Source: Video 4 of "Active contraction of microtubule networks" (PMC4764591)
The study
The authors add Taxol to cell-free Xenopus laevis egg extract, so that microtubules assemble and stay stable, load it into thin microfluidic channels, and ask how motor proteins organise the microtubules on large scales. Cytochalasin D is used to keep actin filaments absent.

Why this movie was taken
It is part of the basic low-magnification description of the system, with a field of view spanning the whole channel width. There are no cells. The single grey channel should be Alexa-647-labelled tubulin (about 1 µM; 2.5 µM Taxol), which marks microtubules plus a background of unassembled tubulin. Spinning disk confocal, 2x objective. One panel; the channel runs left to right and continues beyond the frame (standard channel: 18 mm long, 1.4 mm wide, 0.125 mm high). No motor inhibitor is mentioned for this movie. The clock is minutes:seconds, 00:00 to 45:00 (136 frames, so about 20 s apart if evenly spaced); imaging starts about 1 min after Taxol addition. Scale bar 500 µm.

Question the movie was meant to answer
How does the distribution of microtubules in the channel change over time, and is the behaviour the same all along the visible length?

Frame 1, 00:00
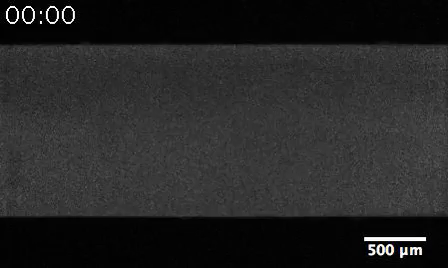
The system is egg cytoplasm without cells: Xenopus extract keeps the tubulin, motors, microtubule-associated proteins and ATP supply that would normally build a spindle, but has no membrane boundary or, here, actin filaments. Taxol promotes microtubule assembly and suppresses depolymerisation, so filaments persist long enough for motors to rearrange them. In other extract work, dynein walks toward minus ends and gathers them into asters and spindle poles, while kinesin-5 (Eg5) crosslinks and slides antiparallel microtubules apart. The movie asks what such local forces do to microtubules across a millimetre-wide channel, and whether distant stretches of it behave alike.

About a minute after Taxol addition, the extract shows no large-scale microtubule organisation. Labelled tubulin fills the channel evenly from wall to wall and along the roughly 3.6 mm in view, about a fifth of a standard channel, with no gap at the walls and no bundles, asters or dense patches; the fine grain in the close-up is probably noise. Short microtubules have probably begun to form, but this objective cannot resolve single filaments, and a uniform mix of filaments and free tubulin would look the same as tubulin alone. Motors may already be at work locally, but they have not visibly redistributed tubulin.

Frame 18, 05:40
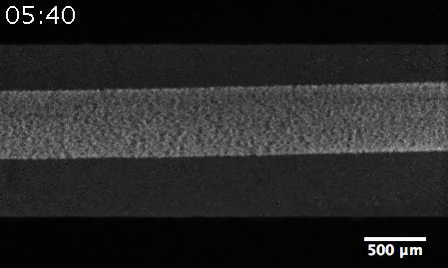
The microtubules have joined into a connected network that contracts as one body. By 01:00 they form a mottled texture, probably small asters or clusters, and the network has begun leaving both walls. Its width falls from about 1.4 mm to 1.1 mm at 02:00, 0.8 mm at 03:40 and 0.55 mm at 05:40, fastest around 02:00–03:00 and then slowing.

Tubulin signal rises inside while the vacated fluid stays dim, so microtubules are being packed together as cytosol with leftover tubulin passes out through the mesh. Dynein pulling minus ends together is the likely driver: no motor is tested here, but inhibitor work on this system assigned it about 96% of the contractile stress (PMC4764552). Cytochalasin makes actin unlikely. Each edge peaks near 2 µm/s, plausible if many local contractions add across the width. Denser margins may form because edge microtubules are pulled only inward.

Narrowing is nearly equal along the visible length, without tears. Along the channel the gel does not shorten: from 03:00 its texture shifts slightly toward the right end, more so farther right, a stretch of about 1%. The slight tilt and off-centre position probably reflect drift or uneven wall release.

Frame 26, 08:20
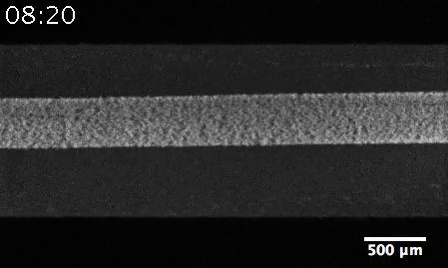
The network is still contracting but losing speed, as if approaching a density at which motor pulling is balanced by resistance from packed microtubules. Its width falls from about 0.55 to 0.40 mm, each edge moving inward at roughly 0.5 µm/s, about a quarter of the earlier peak. Fluid squeezing through an ever-tighter mesh, or weakening motor activity, could also slow it.

Tubulin signal keeps rising inside, and the mottle resolves into brighter clumps around dark pores, so microtubules are probably also gathering locally. Recognisable clumps and a short streak move inward with the network and keep their order, suggesting a cross-linked gel rather than freely mixing filaments. They also slide lengthwise toward the right end, by only about 5 µm near the left end but 40–50 µm farther right. The gel is therefore stretching by nearly 2% along the channel while it narrows, probably because contracting network beyond the view pulls on it. Both ends of the view narrow equally without tears, and the tilt lessens slightly.

A faint line of tubulin, aligned with the channel, appears in the vacated fluid near one wall by about 06:40 and persists. It may be leftover tubulin assembling into new microtubules that then cluster, or material left behind.

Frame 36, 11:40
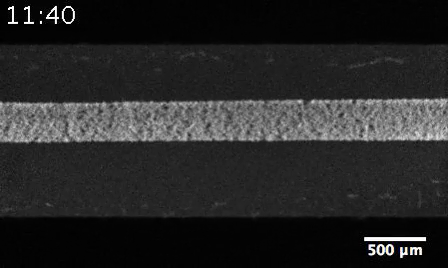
The network is still contracting but creeping toward a packed state. Its width falls from about 0.41 to 0.32 mm, with each edge moving in at roughly 0.2 µm/s, less than half the previous rate and about a tenth of the peak. Tubulin signal rises slightly while pores and one bright streak remain recognisable, so the microtubules probably still hold together as a gel. That gel keeps stretching lengthwise: landmarks slide toward the right end by about 15 µm near the left end and 55 µm farther right, nearly 2% more. Small nicks, about 40 µm deep, appear along one margin from about 09:40, possible weak spots under this pull. Both ends of the view narrow almost alike without tears, and the tilt roughly halves, perhaps because a contracting strip straightens under lengthwise tension.

The leftover extract is also organising. The faint line near one wall shortens from nearly 1 mm to about 0.45 mm, brightening and bending, and more flecks appear along both walls. This suggests that microtubules outside the main network, newly assembled or left behind, are themselves drawn together by motors. Their sparse, patchy signal suggests too few filaments to form a channel-wide gel.

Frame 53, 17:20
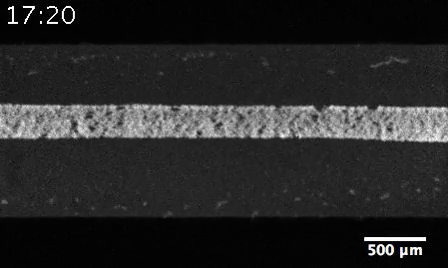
The network is now almost fully packed across its width, while its lengthwise stretching continues and it begins to open. Width falls only from about 0.32 to 0.27 mm, under 0.1 µm/s per edge. Meanwhile, recognisable pores and streaks slide toward the right end, by about 65 µm near the left end but 140–150 µm farther right. Wall flecks barely move, so this is not stage drift. The stretch in this interval is about 3%, bringing the total since 03:00 to roughly 7–8%.

The nicks along one margin widen into notches, and several pores enlarge. The gel is probably under lengthwise tension, with the continuing network outside the view pulling on it and weak, sparsely linked spots yielding first. Tension need not explain the pores: in the paper's companion channel of the same width (Video 3), pores also open in a strip that shows no lengthwise stretch, so local motor-driven clumping can enlarge them. The far right stays finer and less porous, so behaviour along the length is no longer uniform.

The tilt has reversed, which weakens my earlier straightening explanation. Outside, the wall strand shortens to about 0.3 mm and kinks, while other flecks compact and new ones appear, consistent with continuing motor activity.

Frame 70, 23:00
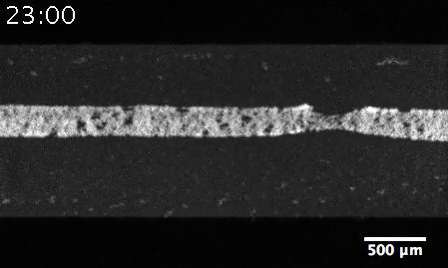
The network is failing under lengthwise tension at its weakest spot. The larger notch spreads from under 0.1 mm to over 0.3 mm, and by 23:00 only a neck roughly 0.1 mm across joins the two sides. This favours tension over local clumping as the notch's cause.

The far margin bends inward as the notch deepens, and the neck becomes dim and streaky, so sparse microtubule bundles are probably being stretched and aligned while cross-links slip or break. The smaller notch barely widens, suggesting that strain concentrates where fewer links carry the load.

The piece beyond the notch retreats rightward by about 250 µm, speeding up from roughly 0.5 to 0.8 µm/s. Wall flecks hardly move, making bulk flow unlikely; motor contraction in the continuing network is probably pulling. The left lip stays almost in place, while the gel behind it still slides toward the notch, by about 75 µm near the left end and 45–50 µm nearer the lip. That side has therefore stopped stretching and shortens by about 2%, and the flared, brighter lip is probably where it packs.

Elsewhere width falls only slightly, to about 0.25 mm, so the behaviour now differs sharply along the channel.

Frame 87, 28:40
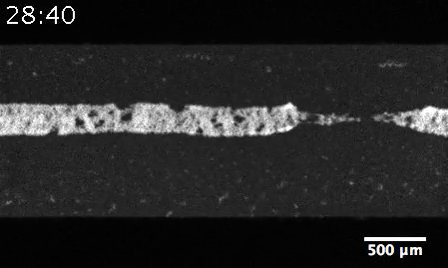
The network has torn through. The neck stretches from a sparse mesh into a thread of microtubule bundles and clumps, still continuous at 28:20. By 28:40 a dark gap of about 0.1 mm leaves only wispy ends, probably because the last cross-links slipped or failed as fewer bundles carried the load.

The right piece retreats about 0.5 mm, speeding up from roughly 0.9 to 1.6 µm/s while the thread holds and to over 3 µm/s in the last 20 s. This acceleration suggests the thinning neck was resisting a pull from the continuing network. The left lip creeps back only about 45 µm until 27:40, then about 60 µm in the final minute, most of it in the 20 s in which the thread parts. Its sudden release supports tension in the network, though elastic recoil and ongoing motor contraction cannot be separated here. Landmarks nearer the left end move progressively less, so the released body is shortening.

Both lips look dense, probably where microtubules pack. Small margin notches in the left body open as the strands across their mouths part, despite this shortening, so local contraction may contribute there. Body width stays near 0.25 mm, and wall flecks barely move while their number keeps rising.

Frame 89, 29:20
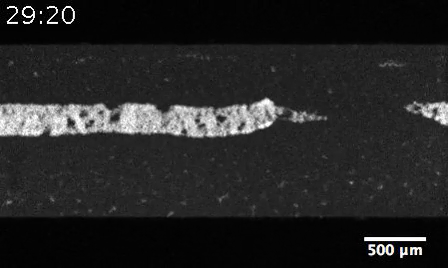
Losing the last bridge has let both network pieces retract rapidly from the break, strong evidence that even the thin thread was carrying load. The gap grows from about 0.1 to 0.63 mm in 40 s, with each wispy tip withdrawing at roughly 6–7 µm/s. The left lip retreats about 180 µm, at over 4 µm/s compared with about 0.5 µm/s while the thread still held and 2 µm/s in the 20 s in which it parted. The thread itself shortens by nearly a fifth, so its stretched bundles are probably relaxing or being reeled in.

Displacement declines from the lip to about 50 µm near the left end, so the intervening gel shortens by roughly 6%. Motor contraction could explain this, because small local shortenings add up along the length and the strain rate is below that of the early contraction. Speed is nearly steady, but two intervals cannot exclude elastic recoil.

Body width stays near 0.25 mm, so microtubules are probably packing lengthwise. The free end bends toward its notched margin, suggesting uneven shortening. Most wall flecks stay put, while a few nearer the body drift oppositely, probably in displaced fluid.

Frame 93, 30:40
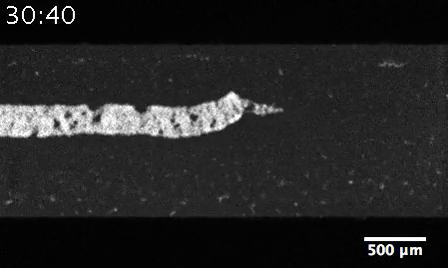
Both network pieces keep retracting, and the left one is now slowing. Its lip withdraws about 270 µm in 80 s, falling from roughly 4 to 2.6 µm/s, while the wispy tip slows from over 5 to about 3.5 µm/s and its thread shortens by another fifth. The right piece retreats at 4–5 µm/s, then slows slightly and leaves the view.

Displacement still falls steadily, to about 95 µm near the left end, so that body shortens by roughly 9–10%. Added to the earlier 6%, this is about twice the 7–8% lengthwise stretch built up by 17:20. Motors are therefore probably contracting the gel, with elastic recoil at most contributing; rising density or fluid drag could explain the slowing.

Body width stays near 0.25 mm, so microtubules probably pack mainly lengthwise. The end curls further toward the notched margin, and the larger remaining notch narrows slightly, as if its tension has been relieved. A fleck between body and wall drifts oppositely, consistent with displaced fluid flowing back.

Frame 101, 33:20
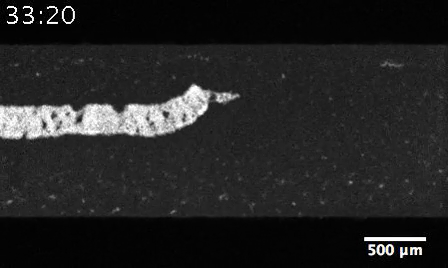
The left network piece is still contracting along its length, but its retraction is running down, probably because its packed microtubules increasingly resist motor pulling. The lip withdraws about 300 µm, slowing from roughly 2.5 to 1.4 µm/s, while the thread slows in step and shortens further.

Displacement still falls steadily toward the left, to about 75 µm near that end, so the gel between shortens by about 12% measured along its bent axis. With the earlier losses, it has lost about a quarter of its length since the break, some three times the stretch built up by 17:20, strengthening the case for active contraction over recoil. Since the break, lip speed has fallen with a time constant of about three minutes, close to the earlier narrowing, so the same process may act along a newly freed axis. Loss of motor activity could also slow it.

Body width stays near 0.25 mm and pores draw closer, consistent with lengthwise packing. The end bends further toward its notched margin, suggesting that this side shortens more. The vacated fluid remains dim, with scattered flecks but no new network forming there.

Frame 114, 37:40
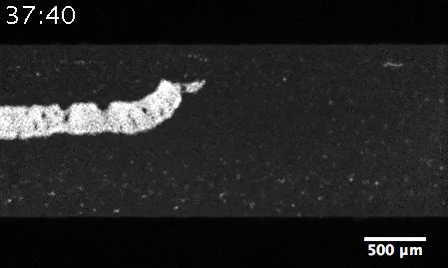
The network is still contracting lengthwise, now at a creep that keeps slowing, so motors are probably still pulling against a gel that is increasingly hard to compress. The lip withdraws about 230 µm in 260 s, falling from roughly 1.3 to 0.5 µm/s. That is a longer tail than the three-minute time constant I gave earlier, so a single exponential does not fit the whole retraction. Shortening beyond the view may help sustain the motion, since gel near the left end still moves about 60–75 µm.

Strain is uneven: the gel between the two notches shortens by about 9%, and the piece from there to the lip by about 13%, even allowing for its bend. Pores in that end piece shrink while body width stays near 0.25 mm, consistent with lengthwise packing; pores also shrink late in the paper's unbroken strip (Video 3), so their closing does not by itself require a free end. The end curls further toward the notched margin, which therefore probably still shortens more than the opposite one. The thread loses another fifth of its length, consistent with its bundles still being drawn together. Wall flecks hardly move, and the vacated fluid forms no new network.

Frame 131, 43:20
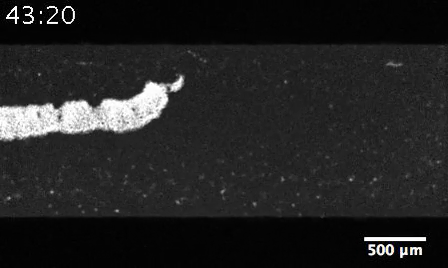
The network is nearing a mechanical standstill: motors are probably still pulling, but its packed microtubules now yield very little. The lip withdraws about 105 µm in 340 s, slowing smoothly from roughly 0.4 to 0.2 µm/s. Declining motor activity or ATP could look the same.

Movement still falls from lip to left, to about 40 µm near that end, so part of the lip's motion comes from shortening beyond the view. The end piece past the second notch shortens by about 6%, and the gel between the notches by only a few percent. Pores shrink or fade while width stays near 0.25 mm, consistent with continued lengthwise packing, although near-saturated signal can also hide small pores. The bend no longer clearly increases, so the two margins now probably shorten more equally.

The thread, lightly loaded at its free end, shortens by about a third and hooks over, consistent with bundles still being gathered. The isolated wall strand also shortens slightly, while most other flecks stay put.

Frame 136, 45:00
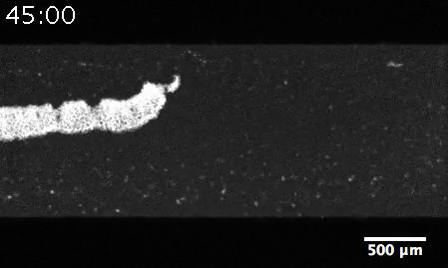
The network is still creeping rather than fully stalled: the lip withdraws only about 20 µm in 100 s, roughly 0.2 µm/s, much the same as at the end of the last interval. Movement again declines to about 10 µm at the notch nearest the left end, so residual shortening is spread along the gel. Body width, notches and bend do not measurably change. Motors probably still pull weakly against densely packed microtubules, though fading motor activity remains possible. The thread shortens by roughly a tenth and stays hooked, consistent with its sparse bundles compacting more readily than the body.

Over the whole movie, microtubules contracted almost uniformly across the channel at first while stretching slowly along it; the connected gel then tore at one weak spot and retracted along its length. Behaviour therefore became strongly position-dependent, leaving one compact piece in view. The vacated fluid retains dim tubulin and nearly stationary flecks. These have roughly tripled in number since 11:40, so leftover microtubules probably kept clustering locally, but they form no second channel-wide network.

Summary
Taxol-stabilised microtubules in cell-free extract join into a cross-linked gel that contracts, probably because dynein gathers minus ends: inhibitor work on this system assigned it about 96% of the contractile stress (PMC4764552), and cytochalasin D makes actin unlikely. Tubulin is uniform at 00:00. By 01:00 the network is mottled and leaving both walls. Its width falls from 1.4 mm to 0.55 mm by 05:40 and 0.32 mm by 11:40, fastest around 02:00–03:00, then slows as microtubules pack and dim fluid is left behind.

Because the gel continues along the channel, contraction probably also builds lengthwise tension. From at least 03:00 the visible gel stretches along the channel, by 7–8% in total at 17:20, and margin nicks seen from about 09:40 widen; one deepens to a neck by 23:00 and its bridge parts between 28:20 and 28:40. Both pieces then retract. The left one shortens by about a quarter by 33:20, some three times the earlier stretch, so active contraction probably dominates over elastic recoil. It bends, its pores close, and by 45:00 it only creeps. Increasing resistance or fading motor activity could explain the slowing.

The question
The movie answers this clearly for the visible stretch. Microtubules change from an even distribution (00:00) to one dense strip with depleted fluid on both sides (11:40), narrowing nearly equally along the view. Behaviour is therefore similar along the length at first, but not throughout: slight lengthwise stretch is present early, notches and uneven pores by 17:20, a gap by 28:40, and by 33:20 one side has a compact retracting piece while the other holds only dim tubulin and flecks.

It answers only partly for the whole channel, since about a fifth is visible and the ends are not. Tearing is not inevitable: in the paper's other 1.4 mm channel (Video 3) the strip also notches but shows no lengthwise stretch and stays whole in view to 45:00. Two fields cannot show how typical tearing is, and no inhibitor in this movie identifies the motor.

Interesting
1. After the break, the piece shortens by roughly 40% along its axis by 45:00 while its width stays near 0.25 mm. The earlier width plateau was therefore probably not a final packed density, although these networks are reported to reach the same final density (PMC4764552); lengthwise constraint may have kept this stretch below it. Pore closure alone does not show this, since pores also open and then partly close in the intact strip of Video 3. Moderately sure, since signal nears saturation and thickness is unseen. Test: cut the strip by laser at different times, with and without dynein inhibition or ATP depletion, using calibrated tubulin intensity.

2. The free end curls toward its notched margin (29:20–37:40) and then holds its bend. That side may contract more because its notches and pores leave room to close; uneven drag or contact with the channel surfaces could also bend it. Low confidence. Test: cut notches on a chosen side and track strain in three dimensions.

3. A strand near one wall shortens from nearly 1 mm to roughly 0.15 mm, and flecks in the leftover fluid roughly triple in number between 11:40 and 45:00, yet no second network forms. Microtubules there may be contractile but too sparse to connect. Moderately sure. Test: vary Taxol or add microtubules to collected fluid, and look for a connectivity threshold.

